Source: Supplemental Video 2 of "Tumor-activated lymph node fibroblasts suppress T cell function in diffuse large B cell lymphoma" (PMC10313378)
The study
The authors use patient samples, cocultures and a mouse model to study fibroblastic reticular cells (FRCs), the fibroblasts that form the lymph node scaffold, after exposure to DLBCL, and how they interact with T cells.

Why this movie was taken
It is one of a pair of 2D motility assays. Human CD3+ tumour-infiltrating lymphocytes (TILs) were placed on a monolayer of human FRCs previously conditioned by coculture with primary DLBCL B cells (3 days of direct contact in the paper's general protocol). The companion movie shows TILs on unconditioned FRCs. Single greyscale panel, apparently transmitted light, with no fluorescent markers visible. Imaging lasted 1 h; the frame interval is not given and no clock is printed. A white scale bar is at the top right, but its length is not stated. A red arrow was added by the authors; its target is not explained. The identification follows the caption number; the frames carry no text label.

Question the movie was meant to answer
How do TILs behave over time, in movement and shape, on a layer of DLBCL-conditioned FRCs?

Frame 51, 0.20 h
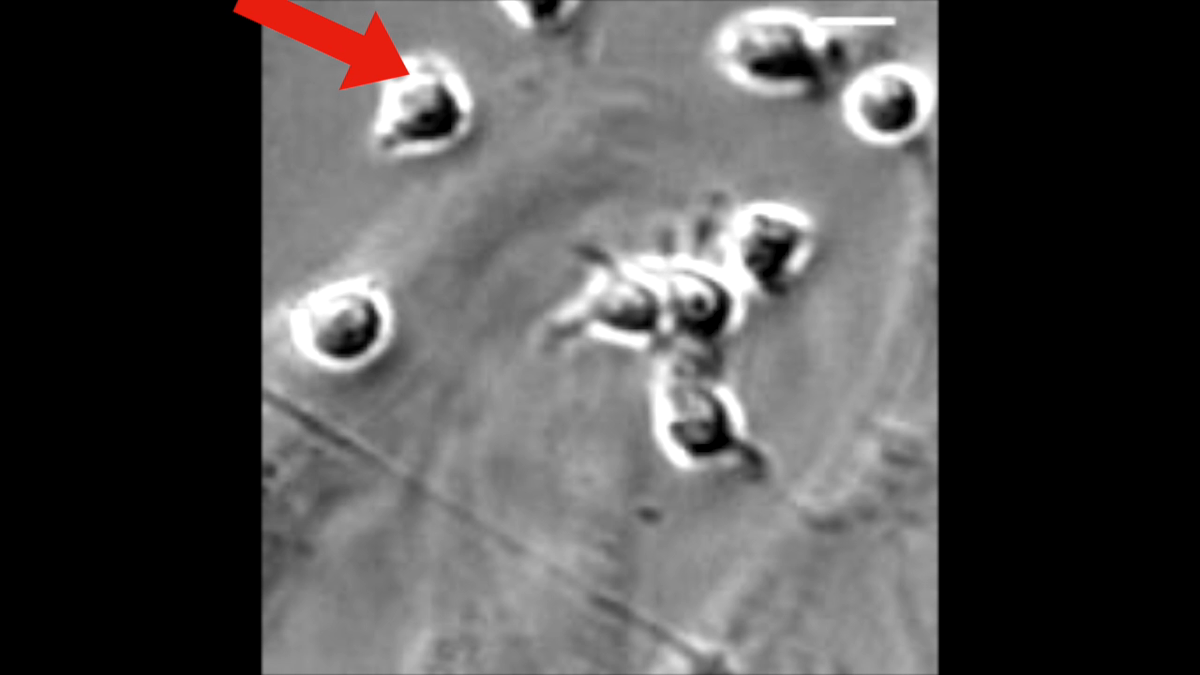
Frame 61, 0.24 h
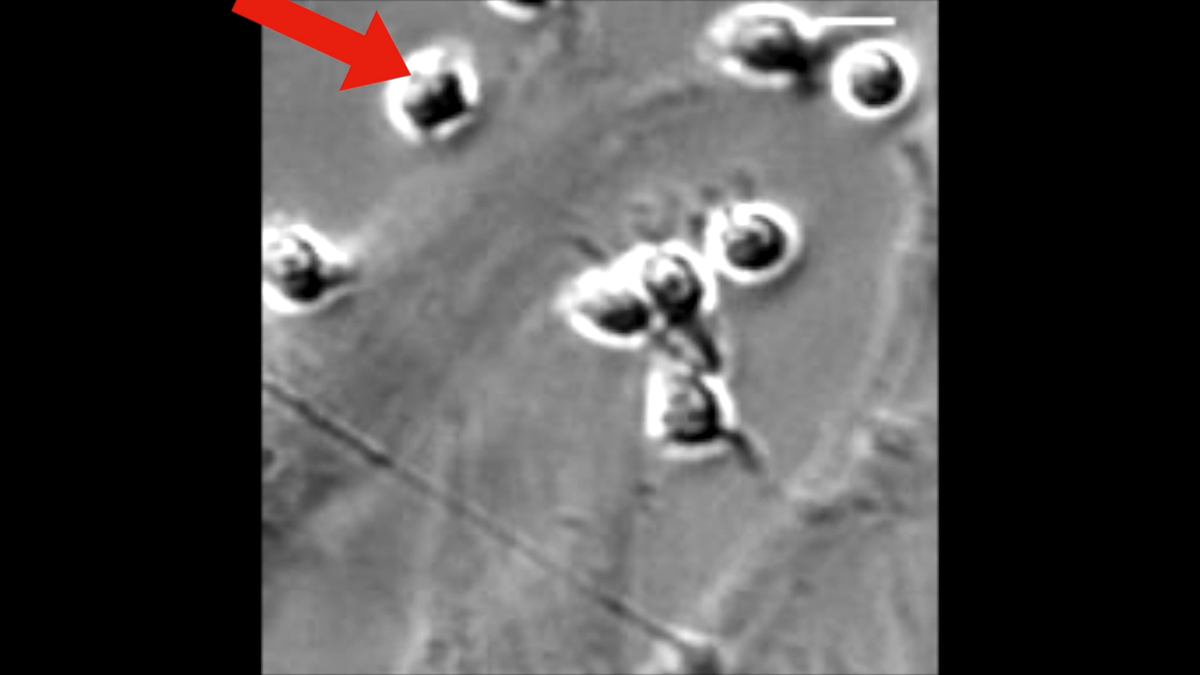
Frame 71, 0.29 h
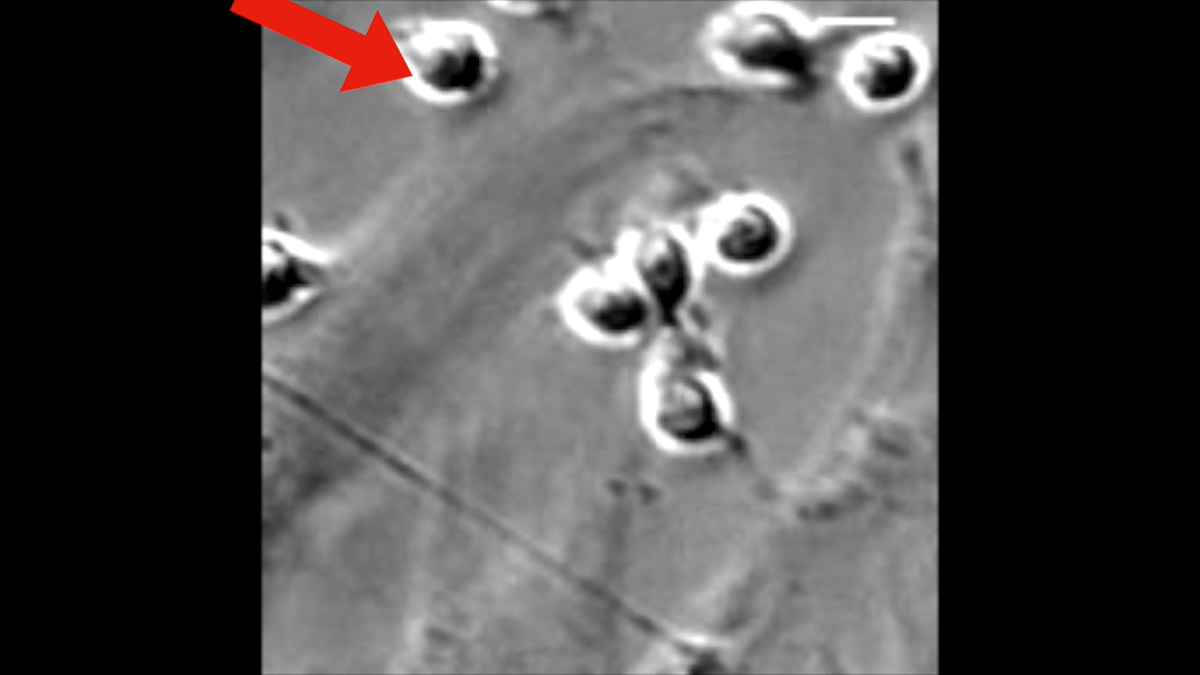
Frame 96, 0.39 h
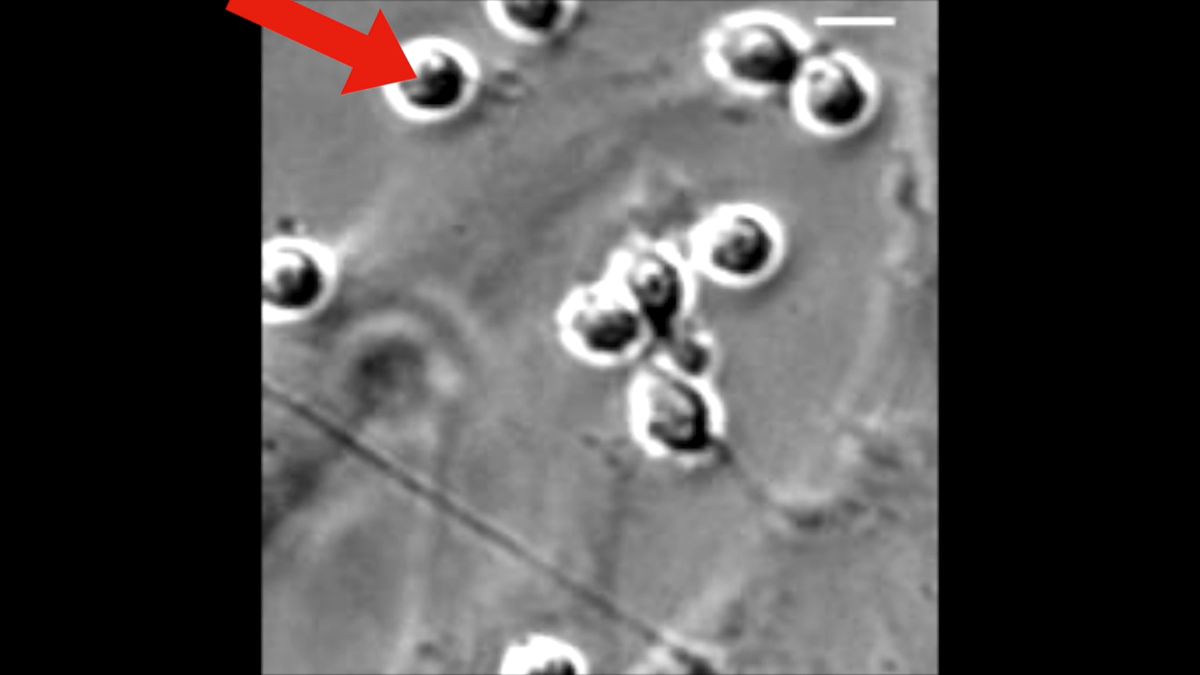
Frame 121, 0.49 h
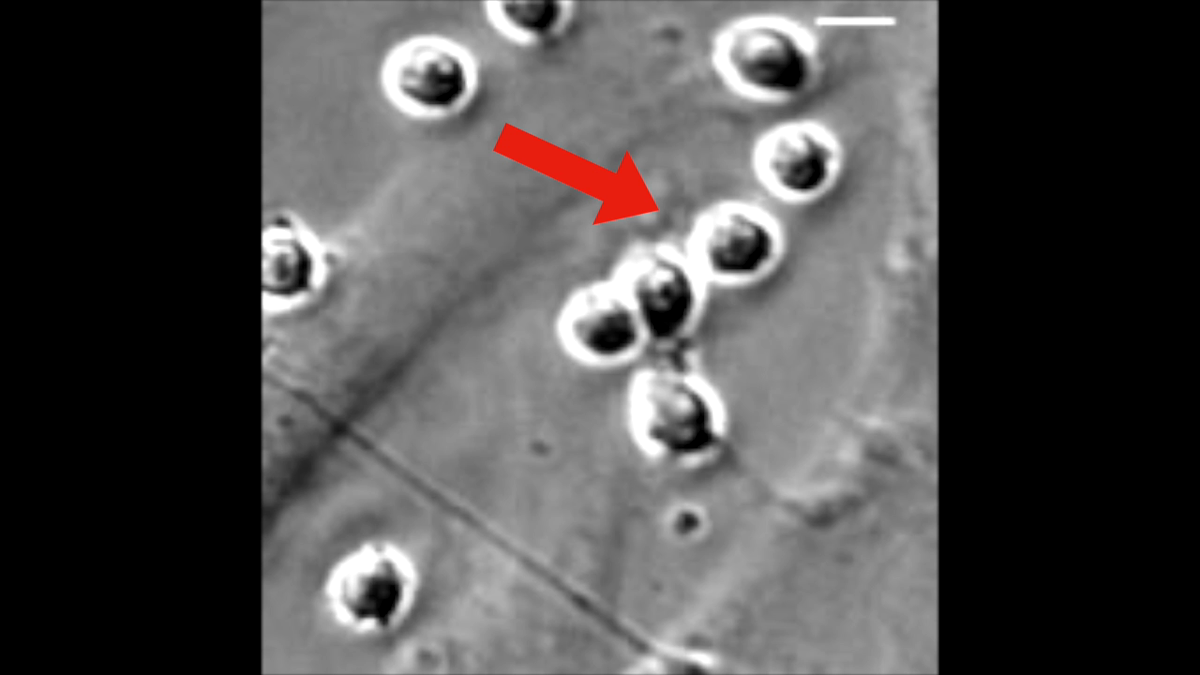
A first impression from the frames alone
Resident TILs lose protrusions and round up across the field, staggered within the cluster. Seen: early resident cells are teardrop, squared or veiled. The upper cluster cell is nearly circular by about 0.23 h, the side cell is compact by about 0.37 h, the middle cell becomes oval to round between about 0.46 and 0.57 h, and the lower cell stays oval. The isolated and first-arrowed cells also lose their feet and corners by about 0.5 h. None of these clearly repolarises afterwards. Known: T cells alternate between polarised and arrested states, and integrin or antigen-receptor stop signals, as well as light damage, can end polarity. Inference: a gradual arrest signal from the conditioned FRCs or from cell contact could explain the staggered order. Rounding of untouched cells argues against contact alone, and a shared cause such as light or temperature remains possible. The staggered order rests on one field.

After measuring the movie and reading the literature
T cells quieten and round up during imaging
In one field on lymphoma-conditioned fibroblasts, all six T cells that stayed in view for the hour lost their feet or corners and became less active, and four of the six ended round, but the cause is untested and other cells in the same field stayed active.

What is missing comes first. There is one conditioned field, and the unconditioned movie contains no full-hour resident that clearly starts polarised. The movies therefore cannot show that the conditioned fibroblasts cause the rounding.

T cells crawl with a front and a tail; when they stop, they often pull these in. Here six tumour-infiltrating T cells remain in view for the hour. All six lose feet, veils or corners, and four of six end round; the lower cluster cell and the isolated cell stay oval. In the single cluster, the upper cell is round by about 0.25 h, the side cell compact by about 0.4 h and the middle cell round by about 0.57 h. Activity, measured as change between images after shifting, falls in all six, although boxes in the cluster overlap and the first-arrowed cell is disturbed by passing objects. A cell-free patch stays flat and background sharpness is steady. Circularity measurement failed, so shape is judged by eye.

The first reader's account needs narrowing. The first-arrowed cell is round at 0.15 h, regains corners by 0.2-0.25 h and rounds again. The change is not field-wide: one round cell crosses the field late and two edge cells bleb or form spikes.

On unconditioned fibroblasts, cells still repolarise and crawl at the end, and whole-field change falls less. But cells keep arriving there, contrast differs, and two lasting cells are round, one of them still from the first minutes. Raw change in fixed boxes also falls in that movie; tracked, normalised change does not. Murine cells on lymphoma fibroblasts are round from the start and cannot show the transition.

The paper already reports slower, rounder T cells on conditioned fibroblasts and proposes ICAM-1 as a brake. Its circularity is one still at 30 minutes; no time course appeared in the passages and panels read. The same Methods say cells had just received soluble CCL21, so early activity may be a fading burst, although CCL21 polarity can last. Cooling is credible, since T cells round below 32 C. Selection matters too: only cells that stop remain in the crop.

My judgement: a real quietening of six cells in one field, most simply the arrest the authors describe. A conditioned-layer cause is about 40% likely; chemokine decay, cooling or light, and ordinary alternation with selection share the rest. What is new is only that shape changes within the assay, so a 30-minute snapshot depends on timing.

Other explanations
1. Fading chemokine response (about 20%, untested). T cells received 1 ug/mL CCL21 for 5 min just before imaging. For: activity is highest at the start and both human movies fall at first. Against: Video 1 keeps polarised cells for 1 h; in PMC10562802 CCL21 gives stable polarisation of naive T cells, with tracks lasting to the end of movies typically 50 min long.
2. Cooling, light or waning health in this well (about 20%, untested). For: touching and separate cells both quieten; T cells round and stop below 32 C in PMC13147160; Methods passages read mention no stage heating. Against: late movement and blebbing in the same field, and no general decline in Video 1; wells or sessions may differ.
3. Normal alternation of polarised and resting states plus selection (about 20%). Motile cells leave the crop, so full-hour residents are by definition the ones that stopped. For: cell A reverses; a Video 3 cell alternates; Video 1 residents are round. Against: 6 of 6 residents begin active and end quieter.
4. Contact or antigen arrest in the cluster alone: low as a sole cause, because A and B also quieten while mostly apart.
5. Focus, drift or display artefact: rejected (flat control patch; steady detail).

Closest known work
PMC10313378 (source; passages, Fig. 7 and supplement pages 38-40 opened): nearest. Same assay, same rounder and slower state; differs in giving one 30-min snapshot. What is left as new is only the within-hour course in one field.
PMC13147160 (passages opened): a T-cell line rounds and loses lamellipodia progressively below 32 C; same appearance, different cause, no FRCs.
PMC10562802 (passages opened): naive human T cells with CCL21 keep stable polarity, with intermittent adhesion on ICAM-1; bears on the chemokine rival.
PMC4755752 (passages opened): FRC-derived LPA supports T-cell motility; does not show this event.
PMC6143661 (abstract only): LFA-1/ICAM-1-dependent T-cell aggregation in tumours; relevant to the cluster.

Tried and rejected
Halo-threshold and gradient segmentation gave broken contours. Polar contours followed the halo, missed feet and lost travelling cell C after it met the cluster; not used as evidence either way. A feet-area count was swamped by FRC texture and stayed flat. In a check unregistered fixed boxes in Video 1 also fell (lower cell 28.7 to 4.7; cross-shaped object 30.4 to 9.1; one background 26.6 to 3.5), so box change alone cannot show a conditioned-specific decline; tracked normalised values did not fall. Template tracking in Video 1 is imperfect, since neighbours pass. Video 4 change uses another mask, contrast and lag: not compared. Videos 5 and 6 (3D, other assay) were not opened.

